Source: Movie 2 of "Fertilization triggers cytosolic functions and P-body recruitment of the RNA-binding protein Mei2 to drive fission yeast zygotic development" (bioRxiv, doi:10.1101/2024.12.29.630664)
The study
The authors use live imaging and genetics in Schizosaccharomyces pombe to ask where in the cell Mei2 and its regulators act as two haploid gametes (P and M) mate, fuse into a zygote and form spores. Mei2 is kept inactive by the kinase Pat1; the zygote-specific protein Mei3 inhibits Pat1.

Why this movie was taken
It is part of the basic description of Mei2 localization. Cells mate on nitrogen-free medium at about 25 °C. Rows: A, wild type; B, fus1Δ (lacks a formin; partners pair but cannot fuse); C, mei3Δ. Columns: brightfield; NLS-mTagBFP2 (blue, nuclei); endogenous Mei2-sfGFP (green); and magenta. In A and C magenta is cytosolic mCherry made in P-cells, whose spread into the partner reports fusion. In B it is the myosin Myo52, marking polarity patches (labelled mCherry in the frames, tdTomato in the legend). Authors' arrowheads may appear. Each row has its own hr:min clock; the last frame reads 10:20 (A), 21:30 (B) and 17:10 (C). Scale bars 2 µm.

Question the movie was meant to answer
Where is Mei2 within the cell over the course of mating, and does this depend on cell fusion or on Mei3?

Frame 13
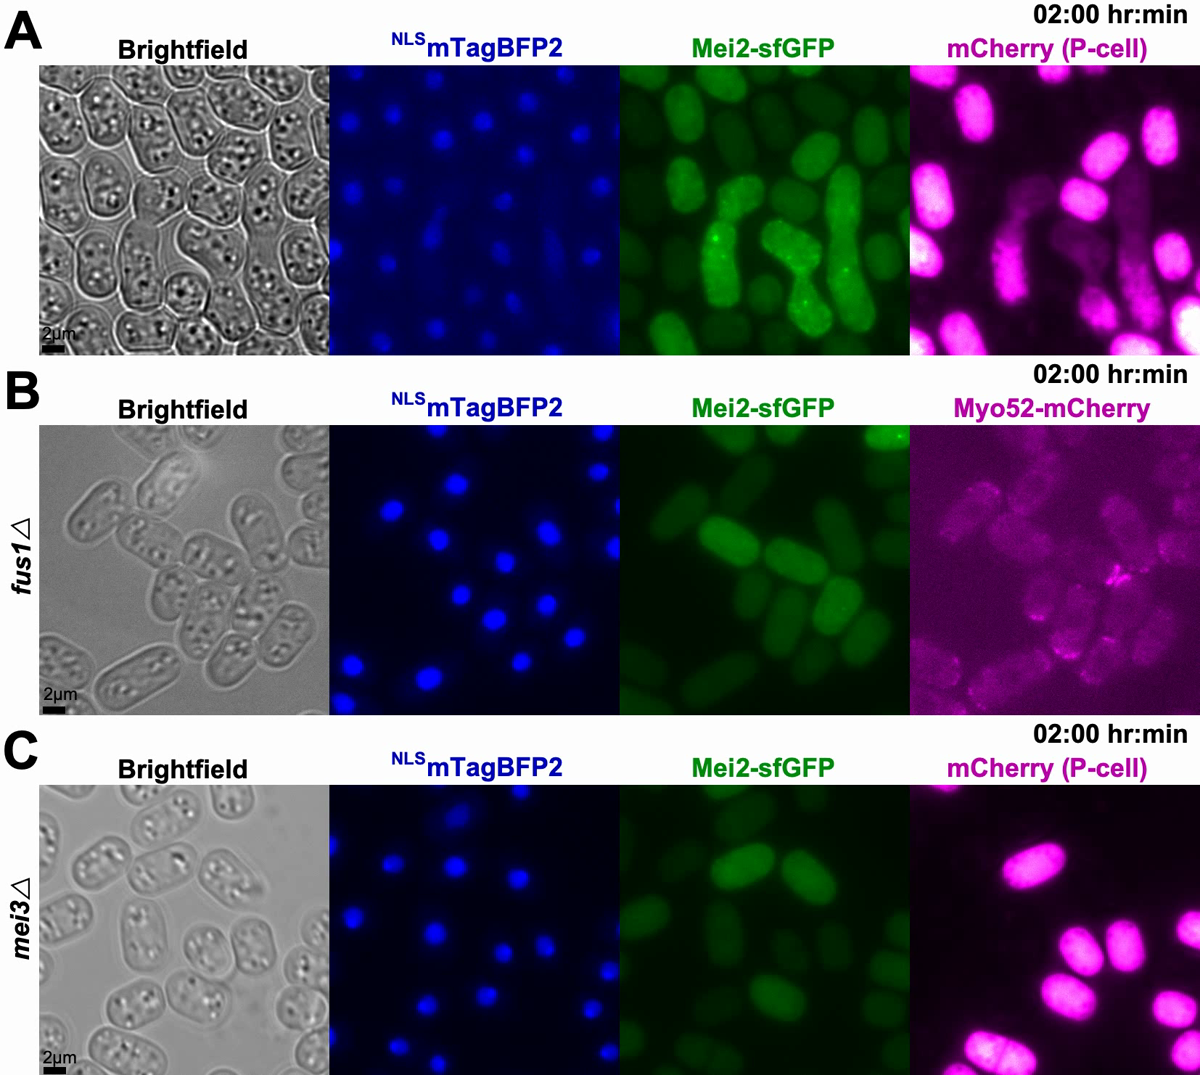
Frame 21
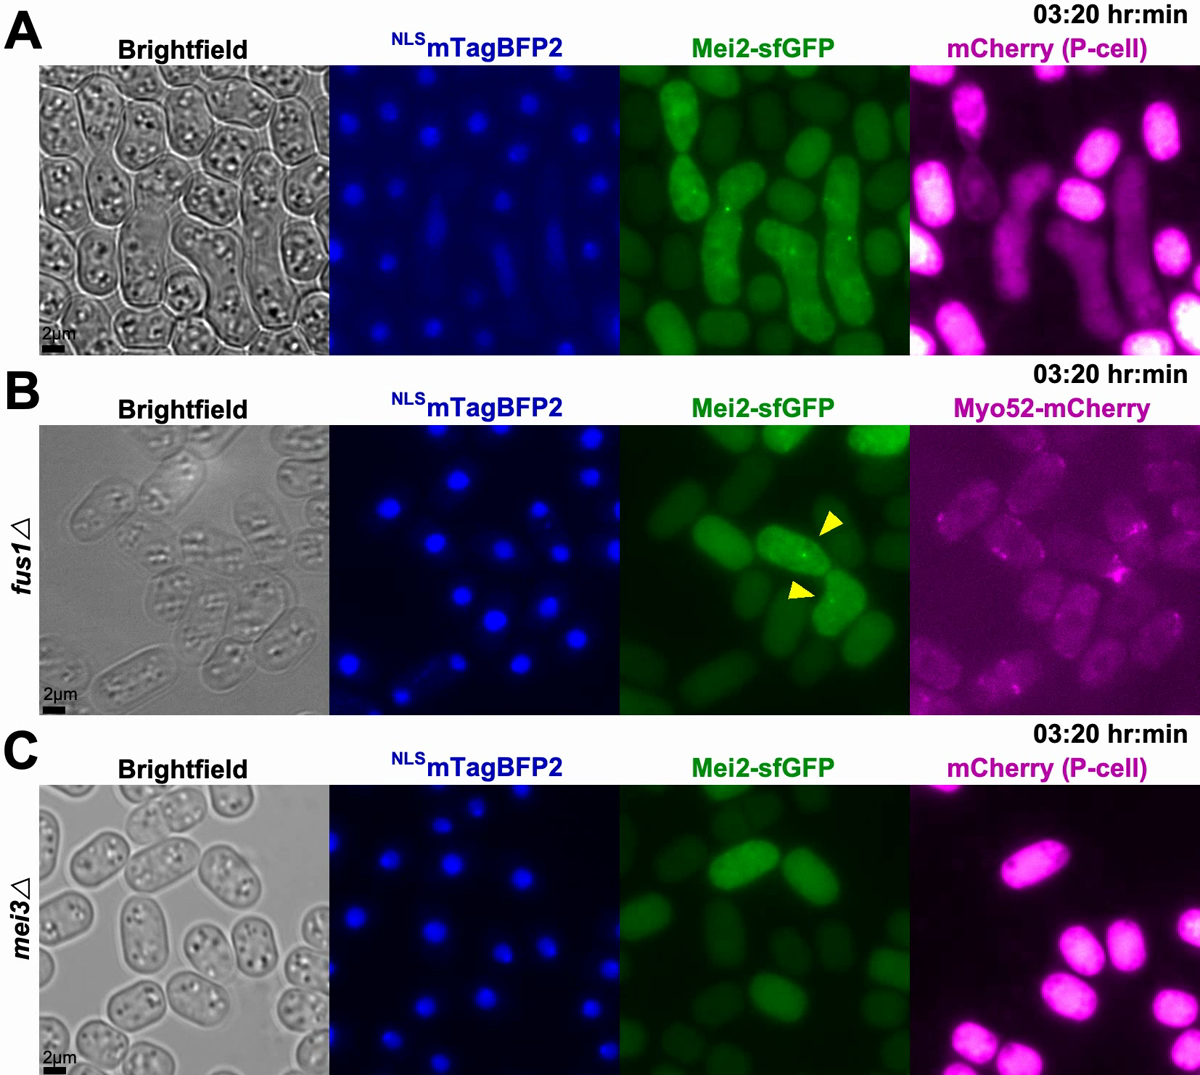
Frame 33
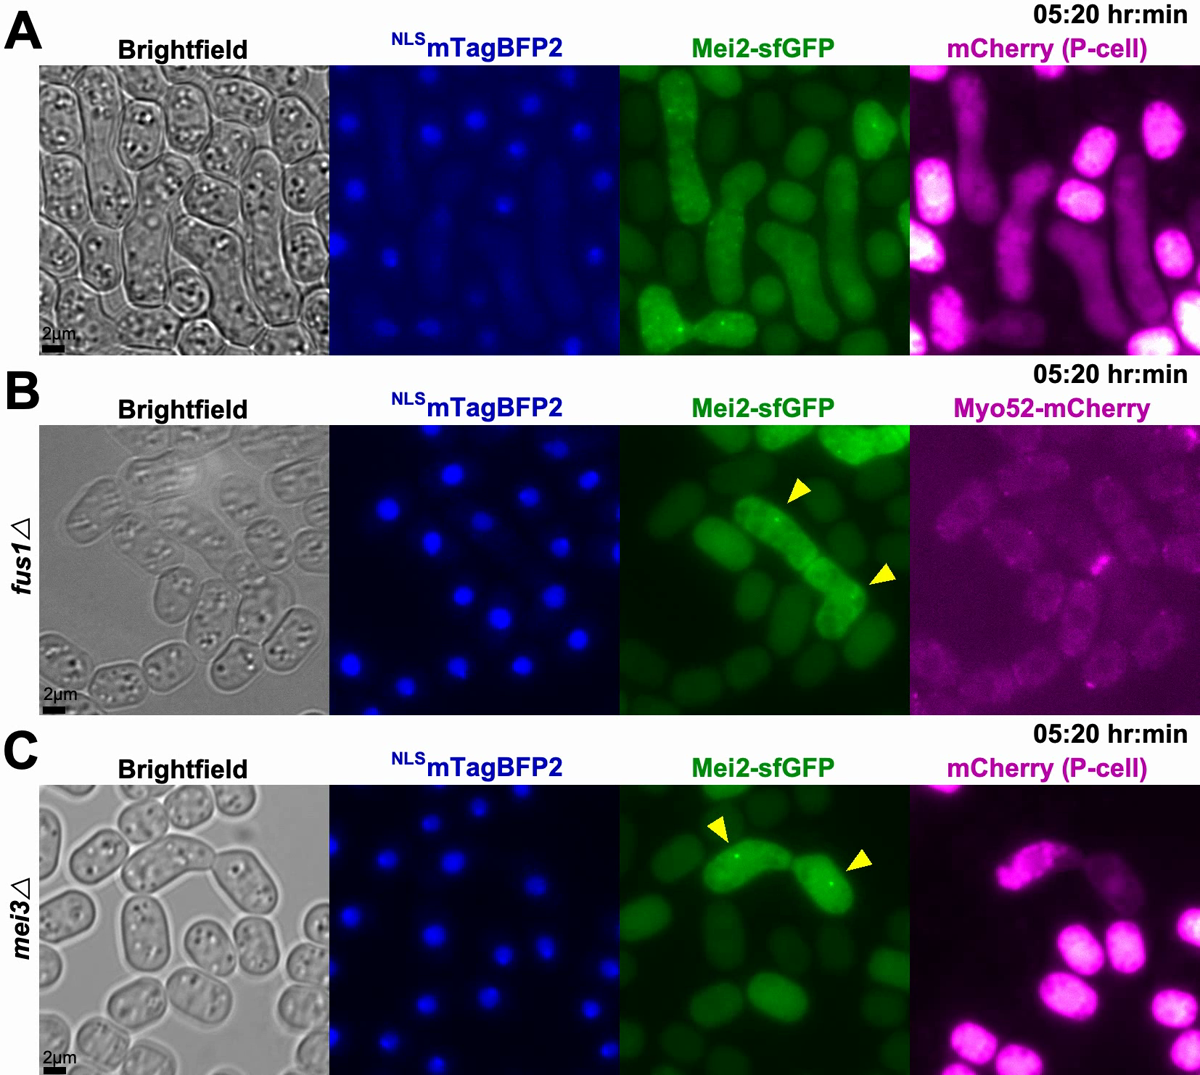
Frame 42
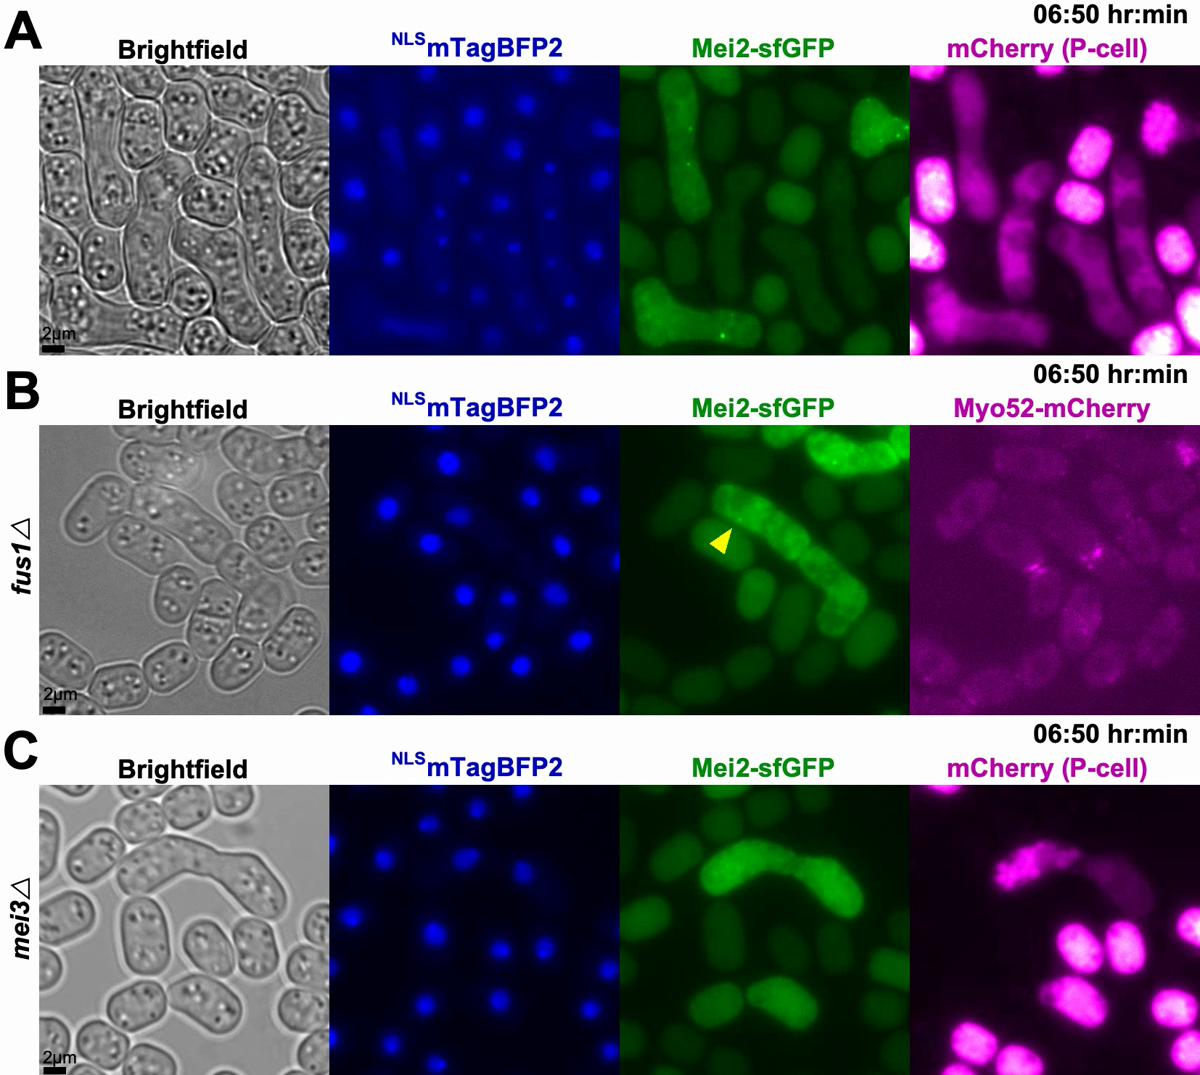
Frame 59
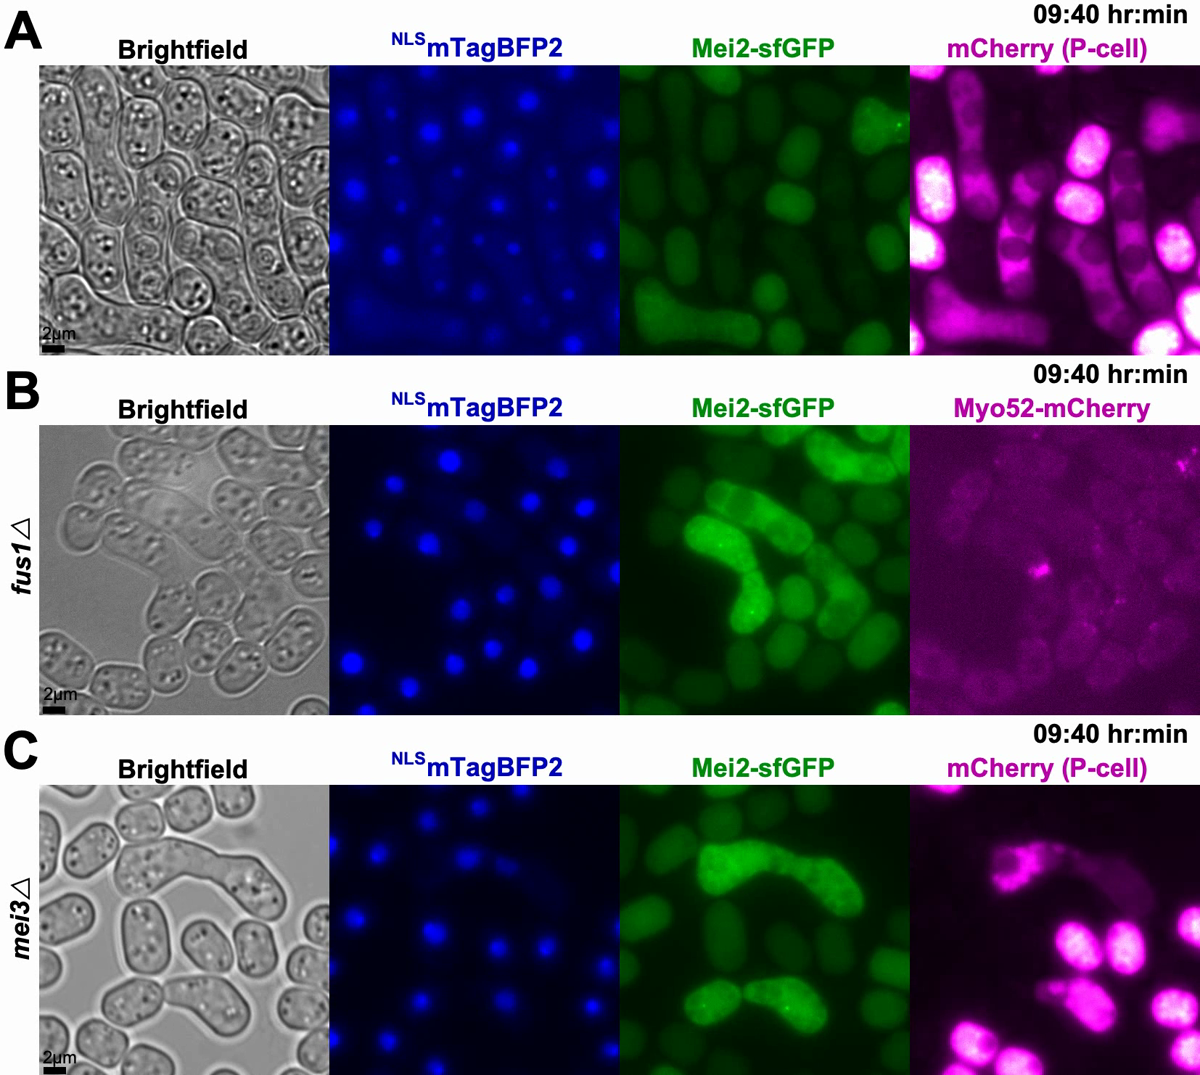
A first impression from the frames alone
Mei2 dots assemble in both gametes before fusion, only in partner-engaged cells. Frames: dots appear in P- and M-cells while mCherry is still confined (wild type, mei3Δ) or where fusion cannot occur (fus1Δ). Unpaired cells with easily visible Mei2, such as the two stacked wild-type P-cells, show no obvious dot. Established: the dot is usually treated as a meiotic-zygote structure formed with meiRNA once Pat1 is inhibited. Inference: close-range pheromone signalling, rather than Mei2 abundance or Mei3, licenses the dot, so haploid gametes with presumably active Pat1 pre-assemble part of the meiotic machinery.

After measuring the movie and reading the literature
Meiosis protein dots form just before mating partners fuse
In mating fission yeast the meiosis regulator Mei2 gathers into a bright nuclear dot shortly before partners fuse (16 of 18 paired cells), which is already the paper's own finding; lone cells with normal Mei2 showed none, but some lone cells carrying nucleus-targeted Mei2 did, so a partner is not strictly required.

Fission yeast gametes carry Mei2 but are thought to keep it inactive until the zygote makes Mei3. The first reader saw Mei2 dots before fusion, only in partner-engaged cells, and proposed that close-range pheromone signalling rather than Mei2 abundance licenses them. No tool here measures pheromone, meiRNA or Pat1 activity, so any cause is inference.

The observation holds. Dots appear before fusion in 12 of 14 cells of fusing pairs, and in all 4 cells of two fus1Δ pairs that cannot fuse. With windows fixed by mCherry transfer, dots occupy 0 of 170 frames more than an hour before fusion, 2 of 42 at 60-40 minutes, and 25 of 42 in the last half hour. Lone or not-yet-engaged cells with visible Mei2 give 0 of 566 frames, and their largest peak is far below a first dot. Partners begin within 30 minutes of each other.

Two fus1Δ pairs give the order of events: a sustained Myo52 patch, then dots 70-90 minutes later. One of these cells had already held bright, dotless Mei2 for five hours; Mei2 rose again only after the patch formed. Two gametes in Movie 8A behave the same way. In the pair where it can be followed, dots become rare as the patch weakens although Mei2 stays high. I had earlier read this as evidence against engagement; the measurement says otherwise. The second pair cannot test it.

The stronger claim, that a partner is required and abundance is not, is only partly supported. In Movie 3, where Mei2 carries nuclear-localization signals, 6 of 18 tracked cells that do not fuse show repeated dots by a rule that excludes nuclear-marker texture. They are 6 of 9 mei3+ cells with brighter nuclear Mei2 and 0 of 4 dim ones, a split made afterwards; none of 5 mei3Δ cells passed. Visible engagement is therefore dispensable in that strain, though distal pheromone is not excluded. Nor is a nuclear-level threshold proven: the paper's plots show higher nuclear/cytosolic ratio but lower total in this strain, and grey levels cannot be compared between movies. Faint dots can also be missed, as in Movie 9.

The central finding belongs to the authors: Movie 2's title, Figs 2A-C, 4E, 8 and S4A, and the Discussion report dots in paired gametes, independent of fusion and Mei3. What remains is a refinement from few cells. The decisive experiment is graded pheromone on isolated gametes, with and without sme2, using wild-type and NLS-tagged Mei2 imaged at matched settings.

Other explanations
1. Partner contact or close-range signalling licenses the dot independently of Mei2 amount (first reader), about 30%. For: dotless plateaus at G 103-128 but first dots at 79-150; dots in fus1Δ pair 1 fade together with the Myo52 patch although Mei2 stays high. Against: dots accompany a fresh Mei2 rise; lone NLS-Mei2 cells form dots. Distal pheromone still reaches those cells, so signalling itself is not excluded, only visible engagement.
2. Simple total-Mei2 threshold, about 10%. For: total Mei2 peaks at fertilization (Fig. S2B). Against: no common G, and dots fade while Mei2 remains high.
3. Cytosolic P-body foci mistaken for dots: concerns frames after fusion; the authors see no such foci in gametes (Fig. 4C-E), and pre-fusion dots sit at the nuclear marker.
4. Focus or detection artefact: unlikely for the main contrast, but faint dots are missed (Movie 9).
5. Culture age: against, since pairs form dots anywhere from f5 to f59 beside undotted cells.

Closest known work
Nearest: the source preprint 10.1101/2024.12.29.630664 (opened). Same movie, same dots, same conclusion on fusion and Mei3. Left as new: the lone-cell comparison, fixed-window timing, order relative to the Myo52 patch (2 pairs) and non-fusing NLS-Mei2 cells with dots (6 of 18).
PMC6789587 (passages opened): review of the Mei2-meiRNA dot at sme2 in meiotic cells; meiRNA induced by Ste11.
PMC4077057 (passages opened): meiRNA dot in zygotes; no gamete timing in the passages read.
PMC1693924 (passages opened): pheromone raises mei2 mRNA; no dots imaged.
PMC7815208 (abstract only).

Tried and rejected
Corrected: my first version said engagement does not maintain the fus1Δ dot. Following the patch between the two nuclei shows it weakening as pair-1 dots become rare, so that claim is withdrawn. A fixed box had drifted off this patch and was discarded.
Counter-measurements: pair 2 has positive frames to f82 although the corridor loses the patch after about f64 (the pair bends and the corridor may miss it), so it cannot test dot loss. Isolated late hits also occur in pair 1 (f94, f124). Movie 8A's top cell has one isolated frame at 0.15 (f26). Movie 9: a bright fus1Δ cell (G 131-168) never reaches 0.15, yet a faint dot is visible in the paused frame (f27-40, scored once); another visible dot at f12 scored 0.04; a very dim cell scored up to 0.24 from noise. In Movie 3, 12 of 18 cells failed the strict dot rule, and mei3Δ cell 4 had as many BFP-only as GFP-only peaks (5 each).
Also discarded: an empty first run, a 0.12 threshold, hits in dim or faded cells, arrow-covered frames, and frames after rows A and C stop. The brightfield check for no projection was made for only four Movie 3 cells.

